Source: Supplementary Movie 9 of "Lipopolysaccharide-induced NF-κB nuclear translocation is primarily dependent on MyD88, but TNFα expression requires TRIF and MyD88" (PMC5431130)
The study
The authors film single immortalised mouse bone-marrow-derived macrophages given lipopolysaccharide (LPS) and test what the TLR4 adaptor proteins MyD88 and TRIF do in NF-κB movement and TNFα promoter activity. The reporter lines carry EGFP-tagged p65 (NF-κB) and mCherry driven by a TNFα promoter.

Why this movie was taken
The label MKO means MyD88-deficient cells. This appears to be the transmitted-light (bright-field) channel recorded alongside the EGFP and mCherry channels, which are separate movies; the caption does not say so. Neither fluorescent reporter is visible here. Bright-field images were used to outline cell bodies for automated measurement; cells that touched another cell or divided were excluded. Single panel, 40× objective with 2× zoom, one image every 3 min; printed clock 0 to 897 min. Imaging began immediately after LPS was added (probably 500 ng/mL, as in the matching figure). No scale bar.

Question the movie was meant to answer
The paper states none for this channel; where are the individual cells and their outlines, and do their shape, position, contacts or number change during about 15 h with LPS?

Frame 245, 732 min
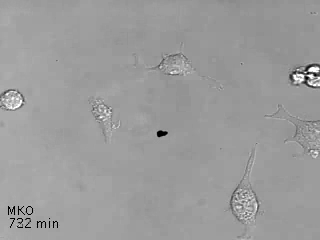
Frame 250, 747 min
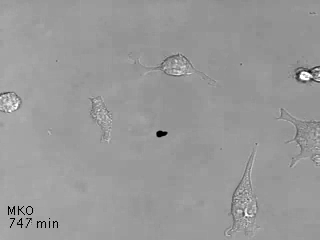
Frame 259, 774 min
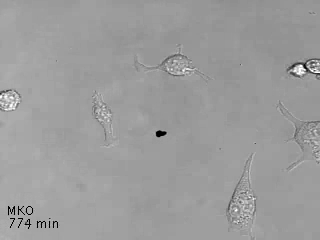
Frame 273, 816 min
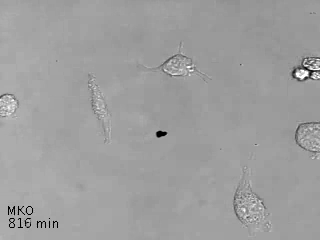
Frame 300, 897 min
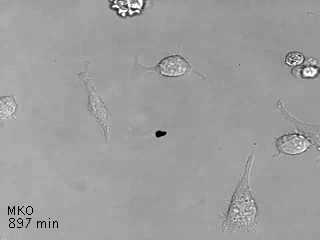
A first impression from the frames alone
A probable daughter extends an arm to nearly the place where its mother's arm ended before mitosis. The spiky cell's upper arm ended at about the same place, measured against the fixed speck at the tapered cell's tip, at 741-774 min. The cell lost all its arms by 810 and divided at 843. At 897 the flat probable sister has a long thin arm whose tip lies almost exactly at the old site. The notes record the division and the arm but not this coincidence. Work on other adherent cells shows that retraction fibres or residual integrin adhesions can outlast mitotic rounding and guide respreading. I infer that a similar adhesion memory passes through mitosis here, in a cell type that otherwise remodels every few minutes. One event and one final frame make chance real.

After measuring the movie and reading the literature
Daughter's new arm overlies its mother's old arm
In one of three macrophage divisions that could be checked, a probable daughter cell put out an arm along almost the same line that its mother's arm had held about two hours before; such re-use of the mother's footprint is already known in other cultured cells, and its cause was not tested here.

One of three testable macrophage divisions, and one of the mother's three processes in that division, shows the reported coincidence. No label for adhesions or membrane exists here, so its cause is untested, and a search for a visible fibre was negative.

The mother, at the right field edge, held an arm up and to the left. She withdrew it at about 792-804 min, was smooth by 810 min and was two bodies by 843 min. In the EGFP channel the second body stays attached to the round daughter and flattens in place, so it is probably the sister, though most of it is out of frame.

The overlap itself is real. The new arm is present in the last six frames, appearing within 3-9 minutes. After registration to about half a pixel, the final tip is about 2 px along and 2 px across from the mother's at 774 min, on an arm about 30 px long. The outline correlates at 0.84 unshifted and at 0.33 or less once turned 10 degrees. The heading, 132.5 degrees, lies within 6 degrees of 76% of the mother's late frames, whereas at similar delays she repeated her own heading that closely only 30-36% of the time.

Several measurements weaken the memory reading. Along the old arm line, the rounded stages score no more than empty background (0.19 and 0.15); an injected line of about one grey level just reached the 95% null, so a steady fibre brighter than about 1-2 levels in the decoded file is unlikely, although compression could have erased a real one. A thread is seen in one frame, f266, during retraction. The mother's lower arm and middle spike were not rebuilt. In TRIF-deficient and double-deficient cells, two divisions with armed mothers gave no such return within about one to two hours. The arm had favoured this heading for over seven hours, so a fixed cue on the glass or cell geometry would serve as well. The event was chosen after it was seen, so chance remains open.

The source paper does not mention it in the passages read, its four figures or its supplement; dividing cells were excluded. The nearest paper opened, PMC7614879, describes daughters of MCF10A cells taking up the mother's footprint along retraction fibres and cites the same in HeLa. What is left as new is a single arm in a single macrophage. I put fibre- or adhesion-guided respreading at about 0.5, chance at 0.25 and a fixed cue at 0.2. Labelled membrane and integrin over many divisions, with randomised arm angles, would decide.

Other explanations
1. Chance alignment of one new arm: about 0.25. One event, picked afterwards, with three mother processes and two daughters to match; 2 of 3 testable divisions negative. Against: outline, heading and length all agree. No formal p value is claimed.
2. Lasting cue in the substrate or cell geometry rather than material left by the mother: about 0.2. For: her arm favoured this heading from about f120 to f264, over 7 h, with sd 11-18 deg. The upper body edge does not help: y 120.5 before, 121 rounded, 125.5 after division, 123.25 at the end.
3. Flat cell is an unrelated arrival: about 0.05. Against: in EGFP a second body is attached from f282 and flattens in place by f296. EGFP level does not discriminate: flat 56-74, round 61-65, neighbour 50-62. Most of the flat cell is outside the frame, so sisterhood is probable, not shown.
4. Replay, drift or codec ghost: under 0.02. Arm absent about 24 frames, then changes from frame to frame; drift under 2 px.

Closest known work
Nearest, opened in passages: PMC7614879. In MCF10A, daughters respread along retraction fibres and take up the mother's footprint, scored by Jaccard index; adhesions and fibres are called a physical memory; Ras breaks fibres and impairs this; HeLa work is cited. Same: phenomenon and proposed cause. Differs: epithelial cells and whole footprints there; here a single arm in one LPS-treated MyD88-deficient macrophage.
PMC6122981, opened in passages: CDK1 and adhesion disassembly; nothing on where daughter arms form in those passages.
PMC10104879, PMC9106588, PMC7521479: abstracts only, not opened: mitotic integrins, kindlin loss, spindle orientation.
No macrophage example was returned; a limited search. Left as new: cell type and single-arm scale, in one event.

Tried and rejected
Residual fibre or spot while rounded: negative twice, now with an injected-line limit of about 1-2 grey levels in the decoded file. Repeats at other divisions: 0 of 2 testable. Farthest-pixel tip finder: noisy and clipped, replaced by along-axis profile. EGFP in arm window: arm nearly invisible in the confocal slice even for the late mother. mCherry: blank in the crop. Upper body edge as support for footprint return: dropped, since it barely moved on rounding. Line score at f295: 0.87, below its 95% null of 1.83, so the thin first arm rests on eye and tip profile. Drift and replay: rejected.

